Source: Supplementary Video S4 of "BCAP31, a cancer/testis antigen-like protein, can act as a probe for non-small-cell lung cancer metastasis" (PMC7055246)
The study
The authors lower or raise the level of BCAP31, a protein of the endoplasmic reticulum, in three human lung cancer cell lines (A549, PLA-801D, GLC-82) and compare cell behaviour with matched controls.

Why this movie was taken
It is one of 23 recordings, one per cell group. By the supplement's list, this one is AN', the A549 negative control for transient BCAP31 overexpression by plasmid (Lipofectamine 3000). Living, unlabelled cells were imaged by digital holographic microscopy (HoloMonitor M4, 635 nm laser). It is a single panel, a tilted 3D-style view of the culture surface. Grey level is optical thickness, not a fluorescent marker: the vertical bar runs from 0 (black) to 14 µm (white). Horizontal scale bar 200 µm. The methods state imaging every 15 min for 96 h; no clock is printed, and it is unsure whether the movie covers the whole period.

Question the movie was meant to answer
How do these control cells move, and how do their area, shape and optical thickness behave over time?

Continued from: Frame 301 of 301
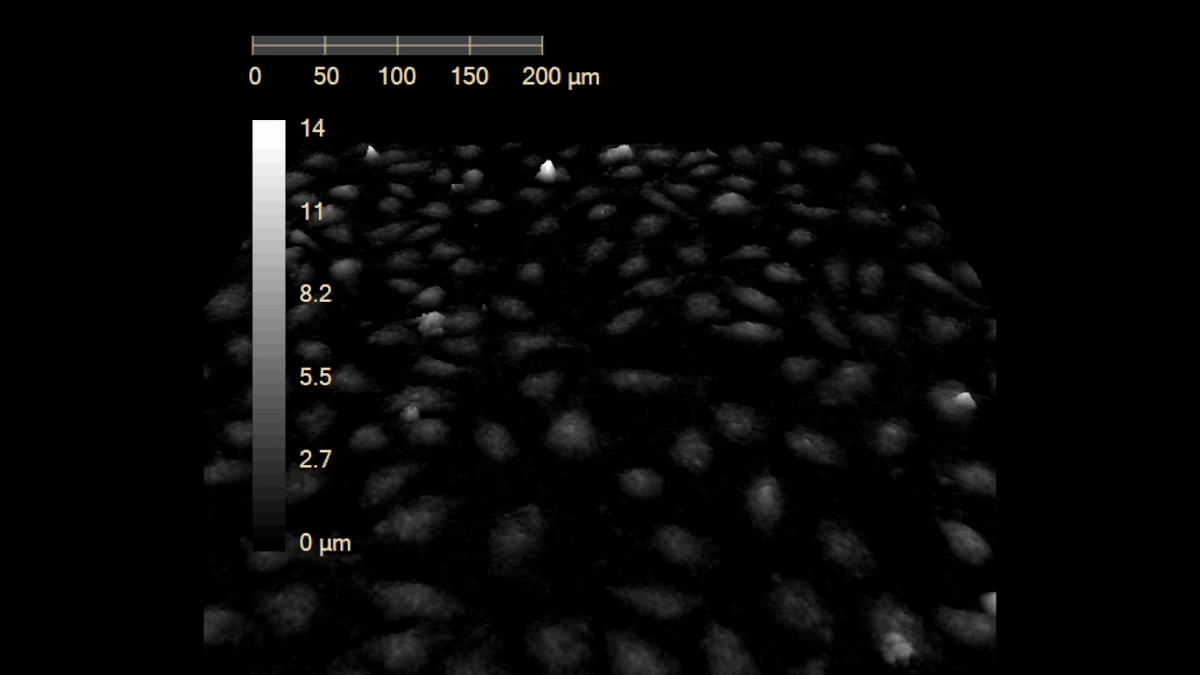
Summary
These A549 control cells alternate between flat, adherent interphase and brief rounding for mitosis. Integrin adhesions and actin protrusion probably keep them spread, while cortical actomyosin tension and swelling, known from other cells (PMC7423972), raise the mitotic dome. No clock is printed. The 301 frames hold only 51 different images, each shown for about six frames; at the stated 15 min they span about 12.5 h. The biology supports this over 96 h. Cell number rises about 1.6-fold, or two-thirds of a doubling, and A549 doubling time elsewhere is about 24 h (PMC7781920). Domes that visibly divide mostly last one to three images, and A549 mitosis to anaphase averages 30 min (PMC3180452).

The culture starts sparse at frame 1. A thick touching pair has flattened by frame 19, and complete divisions follow from frames 19–37 onward. Near-foreground cells divide in turn by frames 79 and 97, local groups divide around frames 133–169 and 217–247, and a left-central cell divides at 265–301. Daughters usually lower, separate and crawl, by protrusion and tail retraction. By frame 301 the field is fuller, but not confluent. A few cells differ: one compact cell never divides or respreads from about frame 79, one far-field group becomes a jagged clump by 85, one left-hand mitosis goes wrong after 229, and a thick far-edge body persists from frame 13.

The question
The movie answers this largely. The control cells move modestly and individually: the median step is about 3 µm per image, roughly 11 µm per hour if images are 15 min apart. Root-mean-square displacement grows from 4 µm over one image to about 29 µm over sixteen, slower than straight-line travel, and 60 long tracks share no common direction. Contacts form and break (frames 115–133). Single cells alternate between a broad, thin shape and a compact, thick dome. One near-foreground cell goes from about 50 µm wide and 3.5 µm thick to 22 µm wide and 12 µm thick between frames 175 and 181, and its daughters are low again by 193. Transient retraction without division gives smaller changes (frames 199–229 and 283–301). Typical isolated cells have a slightly smaller footprint late on (about 500 to 420 µm²) and lower peaks (about 4.6 to 3.5 µm). These values rest on correcting the tilt for an assumed 567 µm field, and thin lamellae fall below threshold, so the trends are more reliable than the absolute areas. The movie cannot show any effect of BCAP31 or transfection without matched groups.

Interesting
First, sister cells often respread unequally (frames 79, 115, 193, 301). They might inherit adhesion components or cortical tension unequally, or meet different surroundings. I am confident of the asymmetry, but not its cause. Paxillin and F-actin reporters with sister tracking, on uniform micropatterns, would test this.

Second, compact bodies stay with spread cells. The knotted foreground cell changes partners (frames 175–301), so loose adhesion is likely. One small body on the left stays with what appears to be the same spread cell throughout the movie, and another on the right can be followed from about frame 61 to the end; both become thicker in the later part. Such lasting partnership could be firm adhesion, attempted uptake or a dead cell carried along. Confocal membrane labelling with a pH-sensitive dye and annexin V would separate these.

Third, two divisions seem to go wrong. One left-hand cell rounds near its dividing neighbours but becomes lobed and never respreads (frames 217–301). A far-field pair born by frame 55 turns jagged, probably merges with a round neighbour near frame 85, and stays lobed long afterwards. Failed mitosis or death is probable for the first and possible for the second; phase errors may exaggerate the peaks. H2B and caspase reporters would decide, and untransfected controls would test whether transfection raises the frequency.

